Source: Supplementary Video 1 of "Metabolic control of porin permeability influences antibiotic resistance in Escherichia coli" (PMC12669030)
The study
The authors use fluorescent tracers, ion sensors and optogenetics in living E. coli to ask whether the permeability of porins, the water-filled channels of the outer membrane, is regulated, including by ions in the periplasm.

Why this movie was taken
It is an optogenetic test. Bacteria are held in the narrow side channels of a microfluidic perfusion device (mother machine) at 37 °C and given 2NBDG, a fluorescent glucose analogue used as a tracer of entry through porins. Top row, "WT": wild-type cells with empty vector. Bottom row, "ArchT": cells expressing ArchT, a light-activated proton pump, in the inner membrane, used to move protons into the periplasm. Left column, "noLigth" (no light): without 561 nm light; right column, "+561": with it. The colour scale appears to run from dark purple (low signal) to yellow (high 2NBDG fluorescence). The printed clock runs from 0 to 900 s over 301 frames (about 3 s per frame if evenly spaced; some frames are repeats). Scale bar 1 µm.

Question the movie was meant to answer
How does 2NBDG fluorescence in the cells change over time in each of the four conditions, and does 561 nm light have a different effect in ArchT cells than in WT cells?

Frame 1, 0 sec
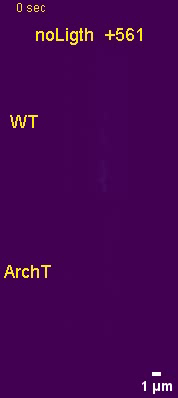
Each E. coli cell here is wrapped in two membranes, and 2NBDG must cross both to accumulate inside. It first diffuses through water-filled outer-membrane porins into the periplasm. From other work, inner-membrane sugar transporters of the phosphotransferase system then import and phosphorylate it, which helps trap it in the cytoplasm. Fluorescence therefore reports net accumulation, the balance of porin entry, inner-membrane transport and loss or breakdown of the dye, rather than porin opening alone.

ArchT, when excited at 561 nm, pumps protons out of the cytoplasm into the periplasm. If periplasmic protons close porins, illuminated ArchT cells should fill more slowly than ArchT cells in the dark. Wild-type cells given the same light control for heating, photodamage and bleaching. Pumping could also raise cytoplasmic pH and membrane potential, so a difference would not by itself prove porin gating.

At 0 s the cells have accumulated almost no tracer: all four conditions sit near the bottom of the scale. Only the illuminated wild-type channel shows a faint file of signal, probably slight early uptake or autofluorescence, so its starting point may be marginally higher. No effect of light or ArchT can be judged yet.

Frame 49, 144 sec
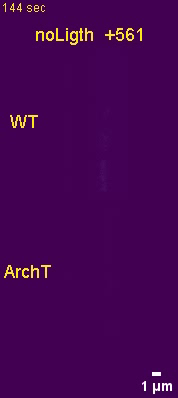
None of the four groups of cells has begun to accumulate 2NBDG visibly by 144 s. The wild-type cells in the dark and both ArchT groups remain near the bottom of the scale, and the faint file of illuminated wild-type cells only flickers around its starting level. Active uptake should make signal build steadily, so that faint signal now looks more like autofluorescence or background than the early uptake I suggested at 0 s.

The shared delay probably means that the tracer has not yet reached the cells in useful amounts, because it must travel through the perfusion tubing and diffuse into the side channels. Uptake too slow to register on this scale is also possible. Because wild-type cells in the dark are equally unfilled, the dim illuminated ArchT cells cannot be taken as evidence that proton pumping has closed porins. The test starts only once the dark controls fill.

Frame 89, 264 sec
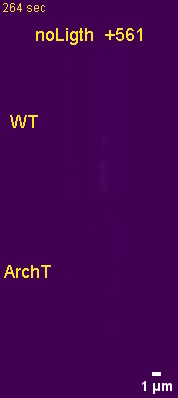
The cells still show no visible 2NBDG accumulation by 264 s: wild-type cells in the dark and both ArchT groups stay at the bottom of the scale. The illuminated wild-type file keeps its faint signal, perhaps slightly dimmer but within its usual flicker. Two more minutes without a rise strengthen the reading of that signal as autofluorescence or background, because phosphorylated, trapped tracer should build up.

The dark wild-type cells have neither ArchT nor 561 nm light to hold them back, so the continuing lag probably reflects late tracer delivery. A scale set for much brighter, later signal could also hide slow early uptake. If the 561 nm light is already on, which the movie does not show, ArchT could be shifting protons into the periplasm before the tracer arrives. Nothing here reports that pumping, and light and dark cells cannot yet be told apart by uptake.

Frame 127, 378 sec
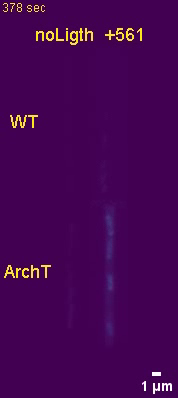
The illuminated ArchT cells are the first to accumulate 2NBDG. Signal appears along their file by about 303 s and builds steadily to 378 s, as expected if tracer enters through porins and is trapped inside. The whole file rises together, so diffusion along the side channel is not obviously limiting, though some cells fill more than others, probably because porin or transporter levels differ. Dark ArchT cells show only a trace by 378 s. Wild-type cells in the dark remain unfilled, and the illuminated wild-type file has faded slightly, consistent with bleaching autofluorescence.

This early order is opposite to what proton-driven porin closure predicts: illuminated ArchT cells lead their dark counterparts by roughly a minute. Yet tracer may simply have reached this channel sooner, especially if the four conditions were recorded separately. Altered cytoplasmic pH or energy state could also speed trapping. The delay is therefore no longer shared, as I described it earlier, and the filling rates after onset matter more than who starts first.

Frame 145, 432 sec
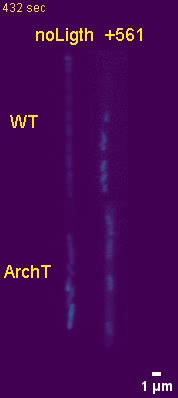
All four groups of cells now hold 2NBDG, but illuminated ArchT cells have almost stopped gaining it. Their rise slows sharply after about 390 s and adds only about a tenth between 396 and 432 s, without dimming, while dark ArchT cells keep filling and their brightest cell now exceeds its illuminated counterparts. Wild-type cells begin filling at roughly 405–420 s, the illuminated file slightly earlier and faster than the dark one. Faint signal also rises around the illuminated wild-type cells, supporting late tracer arrival as the cause of their lag.

The early lead of illuminated ArchT cells, which I read as opposite to porin closure, therefore looks more like earlier delivery. Their near-plateau fits entry being throttled, possibly by periplasmic protons acting on porins. A fading tracer supply, altered inner-membrane transport, or tracer that equilibrates without being trapped could also produce it. Illuminated wild-type cells show that 561 nm light alone does not block filling, but they have only just started.

Between 402 and 405 s the upper dark ArchT cells also slide about 1.5 µm along their channel and buckle against the lowest cell, which stays put. This is mechanical repacking, not a change in uptake.

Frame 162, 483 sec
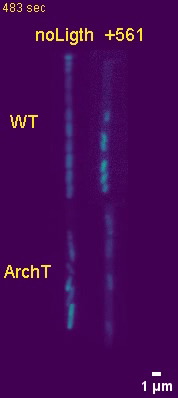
The cells now split into three groups that gain 2NBDG and one that has stopped. Both wild-type files fill steadily from 432 to 483 s, the illuminated cells somewhat faster, and dark ArchT cells also brighten, though unevenly. Illuminated ArchT cells hold the level they had reached, within about 3%, so the plateau is confirmed.

A flat level can mean that entry and loss have both become very small, with phosphorylated tracer trapped inside, or that a low entry just balances efflux, breakdown and bleaching. It could also mean that tracer has equilibrated across the envelope with little trapping. Each reading needs net uptake to have stopped early, as expected if ArchT-pumped protons close porins, but none requires porins to be the step affected.

Rising illuminated wild-type cells argue against light alone as the cause, and rising dark ArchT cells against ArchT expression alone. Reduced inner-membrane import, or a tracer supply that has ended in this channel, remains possible. Within the dark ArchT file a bright middle cell shifts back and forth along the channel while the lowest cell stays fixed, so its brightness is harder to follow than theirs.

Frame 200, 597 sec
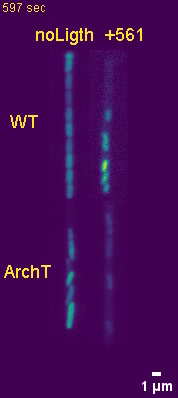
Three groups of cells go on accumulating 2NBDG while illuminated ArchT cells stay at their low plateau, so the gap has become one of sustained uptake rather than onset. Dark wild-type cells nearly double their signal, more slowly toward the end, and cells in the upper part of the file hold only about half as much as those nearest either end. Dark ArchT cells also gain, including some that lagged, so carrying unlit ArchT does not prevent filling.

In the illuminated wild-type file, one cell climbs to near the top of the scale while its neighbours gain less. Cells sharing a channel should see similar tracer and light, so this spread probably reflects differences in porin number, transporter activity or energy state. Averaged over the file, illuminated wild-type cells now gain no more than dark ones, so my earlier "faster" applies mainly to the start and leans heavily on one cell.

Illuminated ArchT cells neither gain nor measurably lose tracer. Persistently low porin permeability fits this, but impaired inner-membrane import or a spent tracer supply in that channel would look the same.

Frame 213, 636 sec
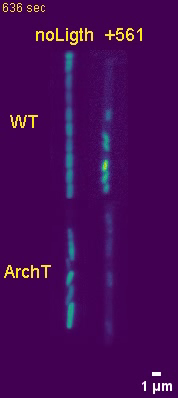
Dark cells go on gaining 2NBDG from 597 to 636 s, but more slowly: the dark wild-type file gains about 8% and the dark ArchT file about 10%. The gain in dark ArchT cells comes largely from the upper cells, which are catching up. Their lowest cell looks flat and uniform because it has reached the brightest level this panel shows, so further filling there would be hidden. Illuminated wild-type cells as a group have nearly levelled off, and their brightest cell flickers around its peak. For them, entry and trapping probably now roughly balance breakdown, efflux and bleaching; saturated phosphorylation could give the same result.

Illuminated ArchT cells change little and remain dim. The gap to the dark ArchT cells therefore still widens slowly. This is compatible with low porin permeability under proton pumping: dark ArchT cells are still taking up tracer while illuminated ones are not, although supply in the two channels could differ.

The differences between illuminated wild-type neighbours persist, which suggests differences in uptake or trapping capacity. The late catch-up of upper dark ArchT cells shows that some of the spread is in filling rate, not in a fixed final level.

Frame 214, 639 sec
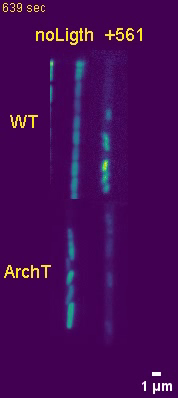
The cells did not measurably change their 2NBDG content in these 3 s, too short a time to show the slow gain of the dark groups. The dark wild-type file moves sideways, along its axis and tilts as one unit, with its cells keeping their order and brightness. This is a jump in stage position or image alignment, not cells moving or growing, and it pushes the end of the file out of view. The other three groups hold their levels, and illuminated ArchT cells stay dim.

The jump also brings in the edge of what is probably a neighbouring channel of dark wild-type cells. At least two of its cells hold as much tracer as the followed file or more, with one spot about three-quarters of the way up the scale, brighter than anything in that file. If so, filling in the dark is not peculiar to one channel, and wide differences between cells occur without 561 nm light. That supports natural variation in porins or transporters as the cause of the spread among illuminated wild-type cells, but this cut-off strip cannot give reliable levels.

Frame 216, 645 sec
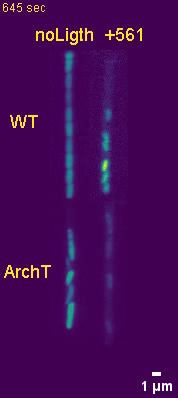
The cells of all four groups keep about the same 2NBDG content through these 6 s, as expected when even the dark groups now gain only a few percent per minute. The dark wild-type file snaps back upright to its earlier place in a single step between 642 and 645 s, with its cells in the same order and at about the same brightness. This confirms that the displacement was a stage or alignment error: cells pushed along the channel by growth or flow would not return together, and the tracer they hold was unaffected.

The neighbouring dark wild-type channel has left the view, so its cells cannot be followed and remain only a snapshot of cell-to-cell variation.

Illuminated ArchT cells stay dim, while the brightest illuminated wild-type cell still holds its high level. The difference in accumulated tracer therefore persists, but this interval is too short to show filling and adds nothing on whether porins, inner-membrane import or tracer supply set it.

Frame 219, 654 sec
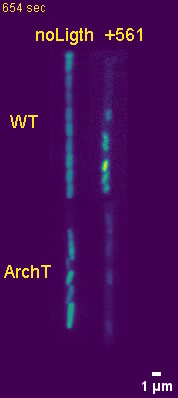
The cells of all four groups show little change in 2NBDG content over these 9 s. The brightest illuminated wild-type cell only flickers near the top of the scale, its neighbours keep their ranking, and the slow gain of the dark cells is too small to see in so short a time. Illuminated ArchT cells remain dim, with no loss beyond flicker.

Illuminated wild-type cells have now held their tracer for most of a minute with little or no dimming, and illuminated ArchT cells have stayed level for nearly four minutes. Light-driven bleaching therefore cannot be fast in either group unless continuing uptake replaces what is lost. This makes bleaching a poor explanation for the low level of illuminated ArchT cells and leaves an early stop in net uptake as the more likely account. Whether that stop lies at porins, at inner-membrane import or in tracer supply is still unresolved, because steady levels do not reveal the separate rates of entry and loss.

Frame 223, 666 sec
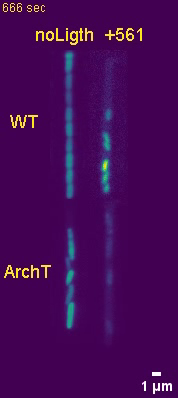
The cells of all four groups hold their 2NBDG content through these 12 s, so the balance between tracer entry and loss has not visibly shifted. The illuminated ArchT file tilts as one unit from 657 to 663 s and is upright again by 666 s, with its slightly brighter and dimmer cells in the same order. This is a registration error like the earlier one in dark wild-type cells, not bacteria bending or being pushed by growth or flow.

Each jump affected only one group, so the four files were at least aligned separately and were probably recorded as separate fields or experiments. That strengthens the case that tracer reached them at different times, and makes filling rate and final level safer comparisons than onset. Illuminated ArchT cells still contain far less tracer than their dark counterparts. This fits reduced porin entry under proton pumping, but a difference in tracer supply between recordings could also contribute.

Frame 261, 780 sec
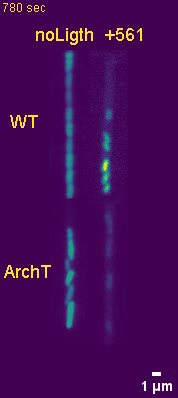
The dark cells keep accumulating 2NBDG slowly over nearly two more minutes, while illuminated ArchT cells do not. The dark wild-type file gains roughly 10% and the dark ArchT file somewhat more, mainly because its upper cells catch up; its lowest cell sits at the brightest level this panel shows, so it cannot report more. Most illuminated wild-type cells are nearly steady and the brightest stays near the top of the scale, but the lowest cells in that file still brighten. Illuminated ArchT cells stay dim and level, so whatever limits their tracer content persists.

The dark wild-type cells do not visibly lengthen: the borders between them stay in place to within about 0.1 µm along a 16 µm file. A file doubling every 20–30 minutes should extend by about 0.7–1.1 µm in this time, so growth is probably slow or arrested, perhaps because the medium is poor in nutrients. Growth dilution is therefore unlikely to shape these levels.

Continued filling in the dark shows that tracer is still available in those channels. It does not show this for the illuminated ArchT channel, so low porin entry, poor inner-membrane import and an exhausted tracer supply there still cannot be separated.

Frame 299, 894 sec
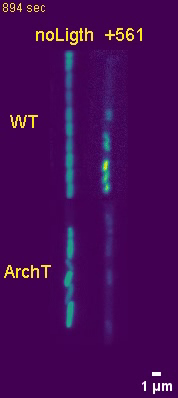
Dark ArchT cells shift within their channel but keep their tracer. Between about 800 and 813 s the upper cells straighten, a dim cell swings into an oblique position, and the bright cell next to it moves toward the lowest cell and turns more upright; then the file is nearly still. Neighbours move differently while the lowest cell stays put, so this is real repacking, not an alignment error, like the earlier buckling of this file. With no growth evident in the dark wild-type file, flow or thermal motion in a loosely filled channel is the likeliest driver. The swung cell stays dim in its new pose, so low uptake or retention explains its dimness better than orientation does.

Dark wild-type cells still gain slightly, by about 6% over this interval, and the lowest illuminated wild-type cells brighten a little while the brightest one dims by a few percent. Illuminated ArchT cells show no recovery and no loss by 894 s. Light therefore goes with low accumulation in ArchT but not in most wild-type cells seen clearly, as expected if periplasmic protons reduce porin permeability. With one channel per condition and differing onsets, altered inner-membrane import or tracer supply remains possible.

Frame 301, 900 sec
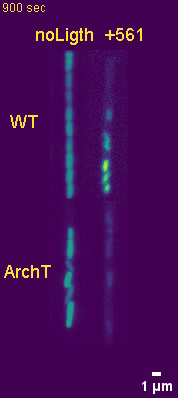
The cells of all four groups keep their 2NBDG content over these last 6 s, with only flicker in the brightest illuminated wild-type cell. Both dark files end filled, still rising slowly until shortly before, and illuminated ArchT cells end at the low level they reached early.

My last note may have drawn the light contrast too cleanly: the upper part of the illuminated wild-type file, if it holds cells, is about as dim as illuminated ArchT cells, so only some wild-type cells clearly fill under light. That panel's grainier background, and the hard brightness ceiling reached by the dark ArchT cells at little more than half the scale, also hint at separate contrast scaling. Final levels are therefore less comparable between groups than I suggested, and the brightest dark ArchT cells may hold more than is shown.

The course within each file is more robust: illuminated ArchT cells stopped gaining tracer within about two minutes and then stayed level for eight, while cells in the other groups kept filling for much longer. This fits ArchT-pumped protons lowering porin permeability, but no porin, pH or transport step was observed directly, so reduced inner-membrane import or tracer supply is not excluded.

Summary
2NBDG diffuses through outer-membrane porins into the periplasm. From other work, inner-membrane glucose/mannose transporters then import it [PMC7116014] and phosphorylation helps trap it, so brightness reports net accumulation. All cells were nearly empty until about 300 s, apart from a faint signal in illuminated wild-type cells, probably autofluorescence. Illuminated ArchT cells filled first, from about 295–305 s, but levelled off at about 400–430 s and then stayed at that low level to 900 s, with at most about 5% loss. Dark ArchT cells showed a trace by 378 s and kept filling. Wild-type cells began at about 405–420 s, with or without light. Illuminated wild-type cells had nearly levelled off by 600–640 s, while both dark groups went on gaining ever more slowly to near the end. Dark ArchT cells repacked in their channel several times without losing tracer. Most likely, ArchT-pumped protons lowered porin permeability so that net uptake stopped early, but neither periplasmic pH nor porin state was observed.

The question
Partly. Dark wild-type and dark ArchT cells fill fast at first and then slowly, and illuminated wild-type cells fill unevenly, one to near the top of the scale. Illuminated ArchT cells rise for about two minutes and then stop. Light therefore goes with a different outcome in ArchT than in wild-type cells: compare 432 s, when all four groups hold tracer, with 636 and 900 s, when illuminated ArchT cells have not changed and the others have filled severalfold further. The cause is less certain. There is one main channel per condition, onsets differ, contrast may be scaled separately (the brightest dark ArchT cells reach a display ceiling, and part of the illuminated wild-type file stays dim), and light timing is not shown. Reduced inner-membrane import or tracer supply could look the same.

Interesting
First, illuminated ArchT cells do not fill slowly; they rise and then stop. The rise levels off with a time constant of about 45 s, close to that of the faint signal beside the illuminated wild-type cells (about 48 s) and faster than the dark wild-type file (about 134 s). Their signal might therefore be mostly tracer that equilibrates with the surroundings and is never trapped, or porins might close after entry has begun. I am fairly sure of the stop, unsure of its cause. Test: wash out tracer, which should empty cells that only equilibrate, and switch the light on before or after tracer arrives.

Second, neighbours in one channel differ severalfold. Some differences persist, as in one dark ArchT cell that stays dim even after changing orientation, while other dark ArchT cells catch up late. This could reflect differences in porins, transporters or energy state. The spread is clear, its cause a guess. Test: tag porins, measure membrane voltage and correlate both with filling rate.

Third, dark cells keep gaining tracer for eight minutes at an ever slower rate, with no visible growth in the wild-type file. Trapping might saturate gradually, or loss might catch up with entry; a supply running out fits less well with upper dark ArchT cells still filling late. Confidence is low, because the brightest of these cells reach a display ceiling. Test: use unclipped intensities, vary the dose and record an inert dye in the medium to track supply.

